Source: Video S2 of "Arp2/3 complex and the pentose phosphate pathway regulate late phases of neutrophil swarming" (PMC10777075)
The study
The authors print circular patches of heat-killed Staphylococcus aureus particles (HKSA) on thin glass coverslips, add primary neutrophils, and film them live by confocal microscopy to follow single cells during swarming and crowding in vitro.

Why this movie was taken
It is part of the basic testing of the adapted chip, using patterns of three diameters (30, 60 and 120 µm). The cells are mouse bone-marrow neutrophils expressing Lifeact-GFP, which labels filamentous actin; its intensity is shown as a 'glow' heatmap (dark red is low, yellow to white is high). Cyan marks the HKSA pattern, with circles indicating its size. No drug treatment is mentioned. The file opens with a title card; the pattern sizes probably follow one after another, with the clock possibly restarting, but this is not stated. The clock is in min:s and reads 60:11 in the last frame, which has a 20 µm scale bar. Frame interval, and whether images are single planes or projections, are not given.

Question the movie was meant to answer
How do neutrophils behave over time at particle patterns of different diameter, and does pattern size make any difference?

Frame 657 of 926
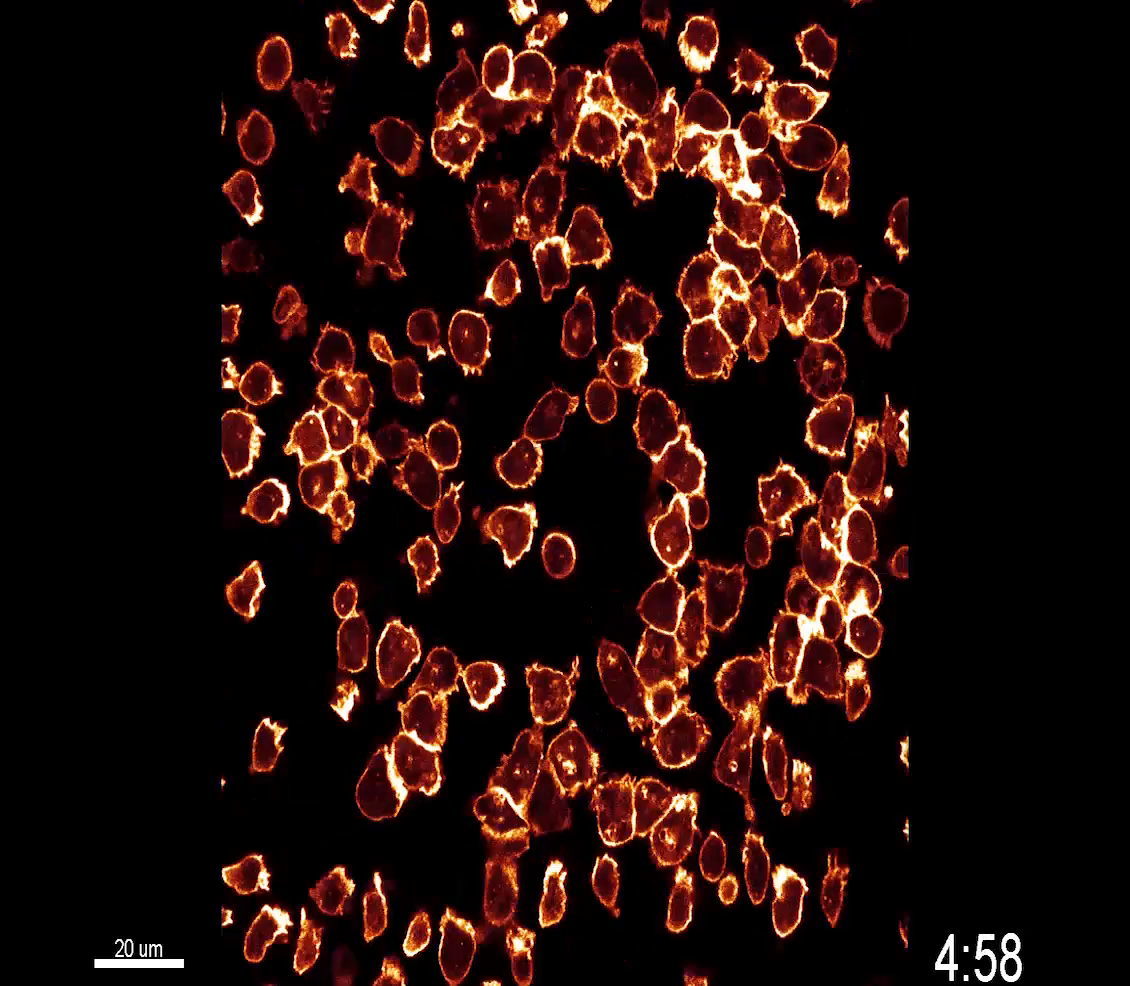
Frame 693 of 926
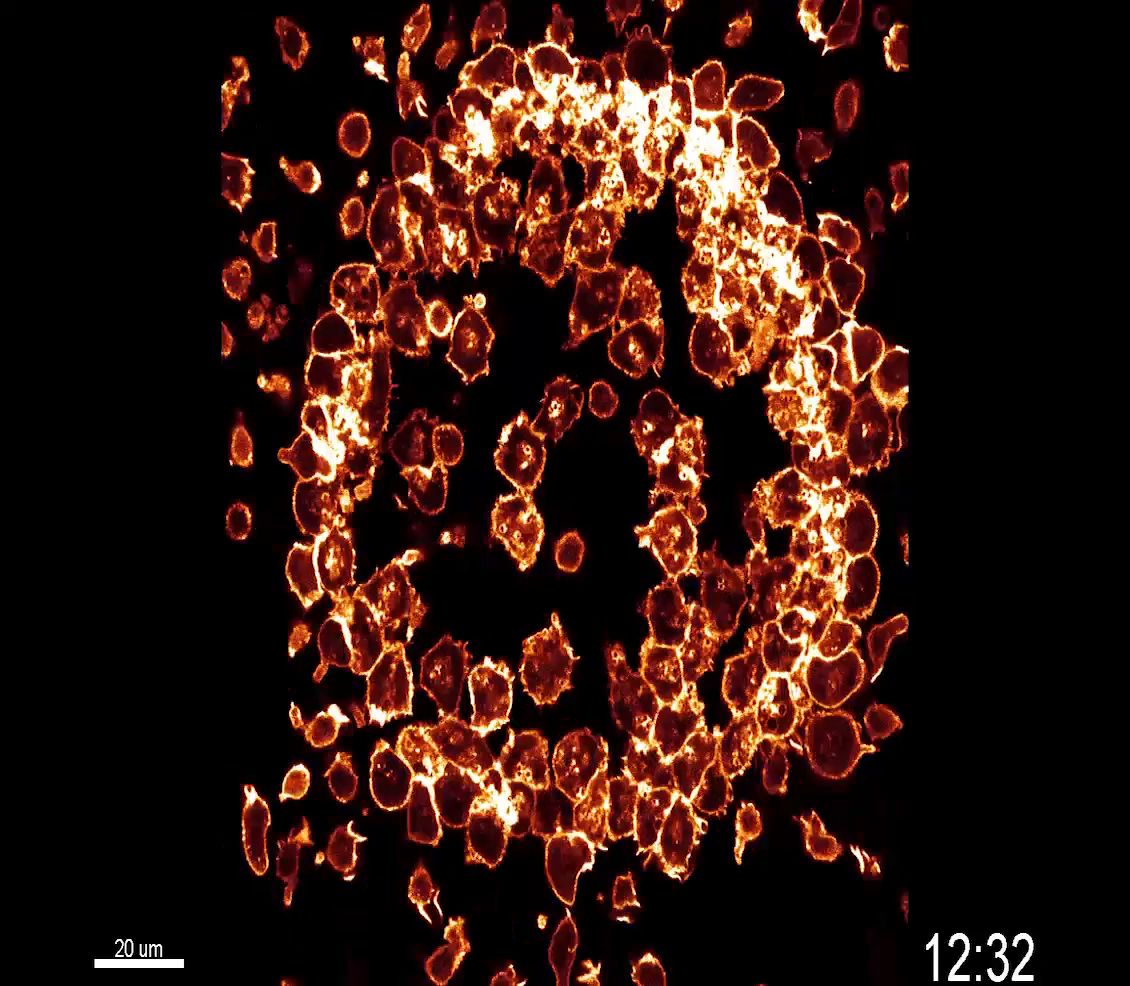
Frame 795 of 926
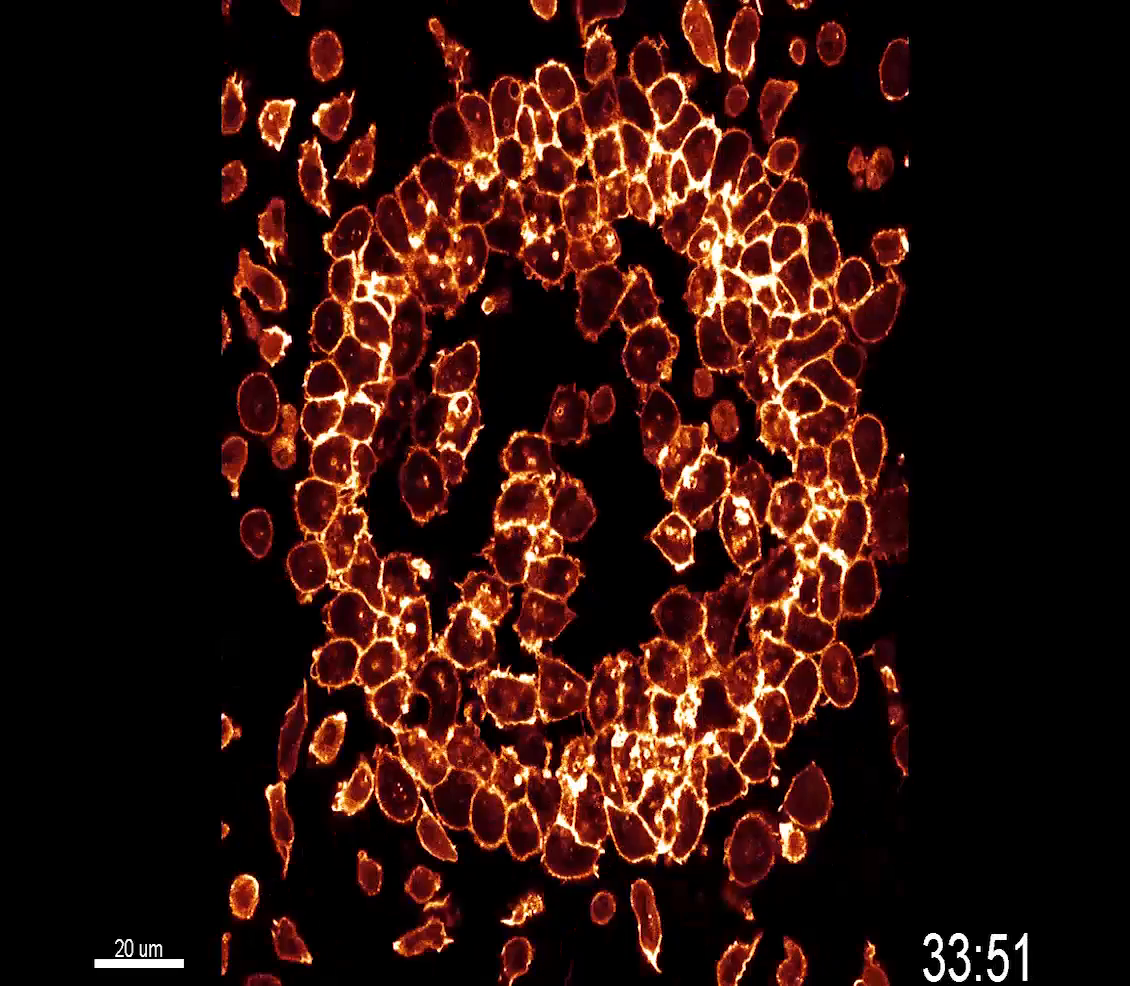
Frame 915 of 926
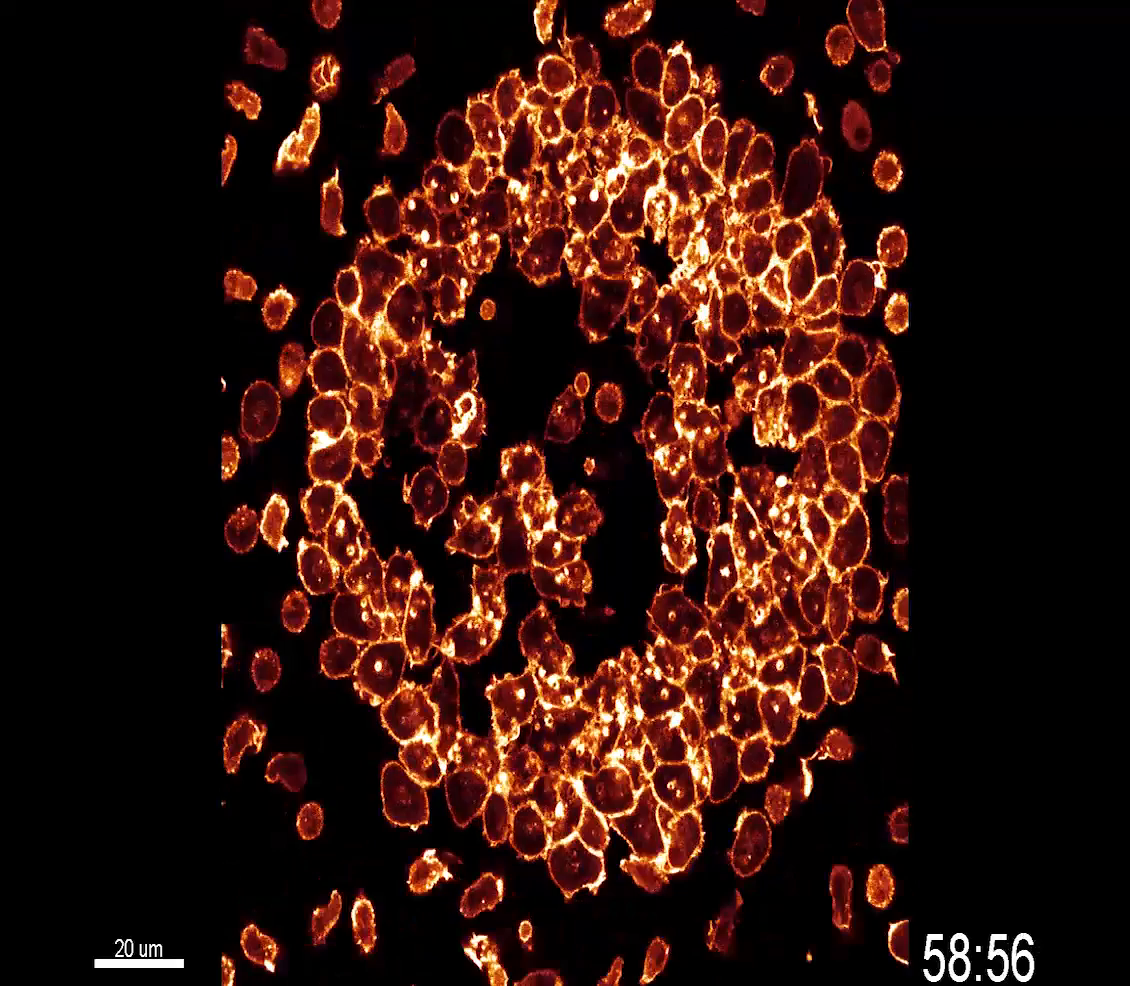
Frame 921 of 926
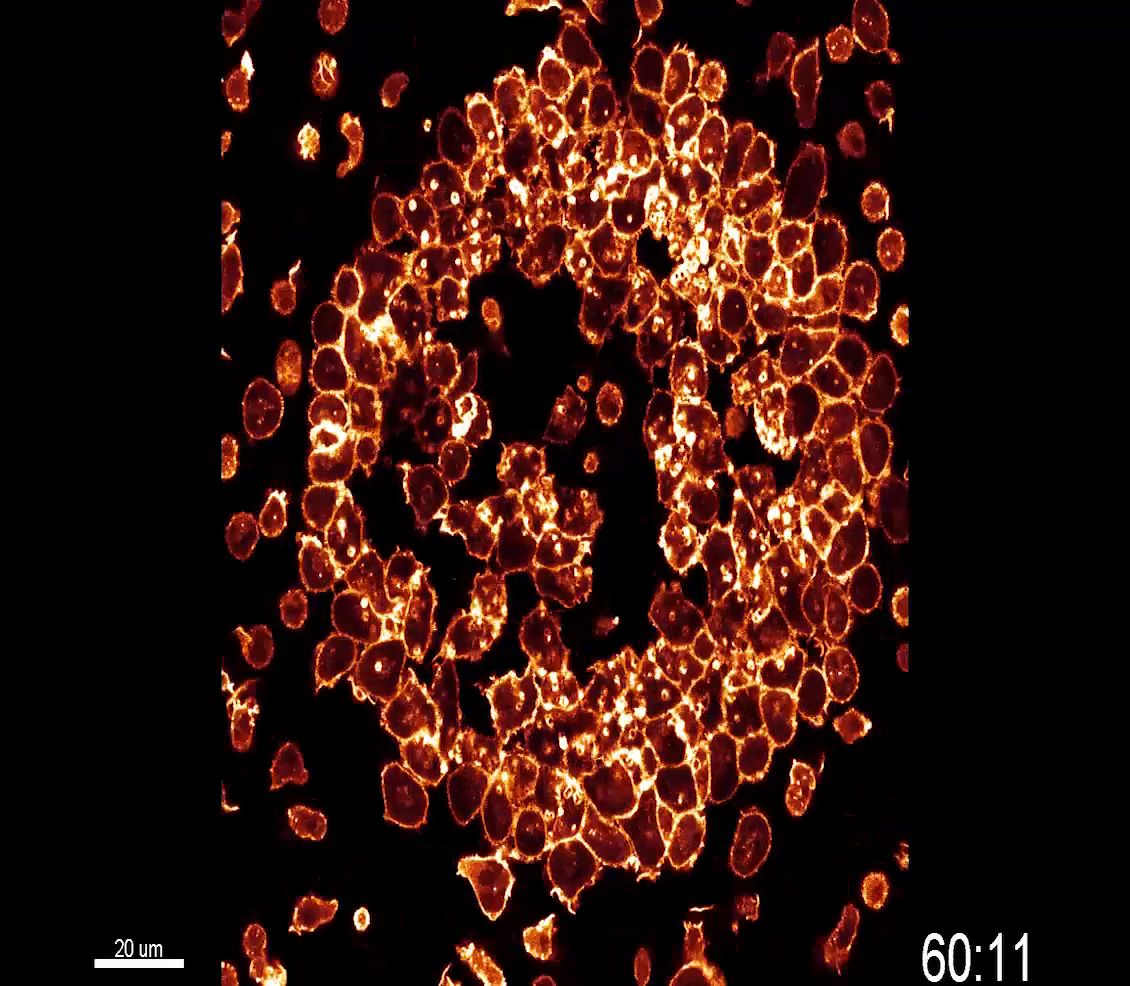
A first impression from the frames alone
Neutrophils arrest as a thick annulus and leave the target centre open for about an hour, although motile cells remain outside. Seen: the ring is continuous by 12:32 and the outer edge then moves little. Only the right side closes much of its inner gap, and the centre stays open at 60:11 while free cells still crawl. The 60 µm ring closed by 8:44. Inference: closure may have a limited reach, because rim cells become adhesive and lose inward guidance, block later arrivals, or lie in a flat attractant field. Patchy coating, local cell supply and replicate variation are not excluded, as there is one disc per size.

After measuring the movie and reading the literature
Neutrophils stop before filling the largest bacterial patch
In one filmed example, immune cells on the largest printed patch of dead bacteria packed into a thick ring and nearly stopped moving, so that about a fifth of the patch in the imaged plane was still uncovered after an hour, whereas the filmed mid-sized patch filled within eight minutes.

Untested first: the bacteria on this disc were not imaged, nothing was perturbed, and there is one filmed disc per size. What follows establishes a pattern, not its cause.

Neutrophils swarm towards bacteria, gather, and then stop. The movie asks whether target size matters. On 1 of 1 filmed 120 µm disc the cells build a thick ring and about a fifth of the disc is still open in the imaged plane at one hour. The filmed 60 µm disc is 99% covered by 7:29.

The stall is real. Coverage of the large disc climbs from 0.37 to about 0.73 in a quarter of an hour, then needs 45 min to reach 0.81. Final open area is 1,658-2,514 um2 over five thresholds. Sampled points on the disc move 0.15-0.22 um/min on net between 12 and 37 min, against 0.6-0.8 outside (n = 55-60 points per group). The first report needs correcting: islands of cells lie inside from the start, all four sides fill somewhat, and outside cells also slow by about 42 min.

A ring is the normal first stage. It closes in the 3 other movies examined, none known to be 120 µm. In Video S3 bacteria are visible in the gap before closure.

The likeliest account, about even odds, is that cells become nearly immobile on bacteria and in the packed rim, so the interior of a wide disc fills slowly and fading recruitment leaves it unfinished. The interior of the large disc shows no inward flow, while the 60 µm disc does at first. Evidence against is substantial: inward flow outside lasts longer at the large disc than at the small one, so recruitment did not simply end early; tracking finds no inward drift outside; early on-disc speeds are similar at both sizes; and cells were already denser at the edge at 1:13. Receptor desensitisation is known to stop swarms, but its role here is untested.

Uneven printing is the main rival: prints in Fig. S1B are patchy. Against it as sole cause, a human 120 µm swarm is also a ring, and a large disc at 2 h keeps uneaten bacteria in its interior with the rim cleared (Fig. 5A). Both are chosen examples.

The source prints the ring (Fig. S1C, S1D) but, in the passages read, comments only on size scaling. What remains new is the time course and a question: do wide targets keep a refuge of uneaten bacteria? Coverage and particle loss against distance from the rim, on many evenly coated discs, would decide. Circles also disagree with scale bars (about 27, 43, 104 µm).

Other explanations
1. Patchy or thin coating in the middle: 0.25 as main cause; untested for this disc. For: the 120 µm prints in Fig. S1B are visibly uneven, at least 1 of the 6 shown with a thinner interior, and the gap here is irregular and lopsided. Against: bacteria in open interior areas of 2 other discs; a human 120 µm disc is also a ring.
2. Geometry, local supply and starting positions: 0.15. For: area outgrows perimeter; more cells at the edge than inside already at 1:13; the size contrast may exceed twofold in diameter. Against: free cells remain outside at 60 min.
3. Physical blocking by the packed rim: not separated from the best explanation; continued inward drift during the stall fits it.
4. Flat attractant field inside: untested, no sensor; absent inward flow in the interior would fit.
5. Imaging artefact: about 0.05. Robust to threshold, and human cells stained for actin and tubulin show a ring; cells above or below the plane are not wholly excluded.
6. Chance, one disc per size: cannot be excluded from the movie; 2 of 2 other large discs pictured are also incomplete, but selected.

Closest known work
Nearest opened: PMC10777075, the source, which pictures the ring (mouse and human) and plots cell-number plateaus. Left as new: only the time course of coverage and motion for one disc, and the question of an interior refuge.
PMC9038224 (review, opened): GRK2-controlled desensitisation of LTB4R1 and CXCR2 stops neutrophils and self-limits swarms. Same: self-limited growth and arrest. Differs: no target-size dependence or open centre in the passages read. Primary report PMC8926156 could not be opened.
PMC8152805 (opened): 30 µm bacterial spots, recruitment then plateau. Differs: one small size, no annulus in passages read.
PMC7184738 (opened): 100 µm Candida clusters. Differs: live fungi, no persistent open centre in passages read.
PMC12256248, PMC11705959, PMC9576560: abstracts only.
The source's reference 9, said to show scaling with pattern size, was not found by the title I recalled, so a ring there is not excluded.

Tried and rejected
Threshold artefact: rejected, five thresholds agree. Held frames: unique pictures used. Whole-field arrest: rejected, outside points move about 3-5 times faster on net from 12 to 37 min, though they slow later. Truly bare centre: rejected. "Gap needs missing bacteria": not supported by 2 other discs, untested here. Early end of recruitment as the first cause of the stall: weakened, because inward flow outside outlasts the slowing of filling, and tracking shows no inward drift. Frame correlation was not relied on, because empty background can raise it.

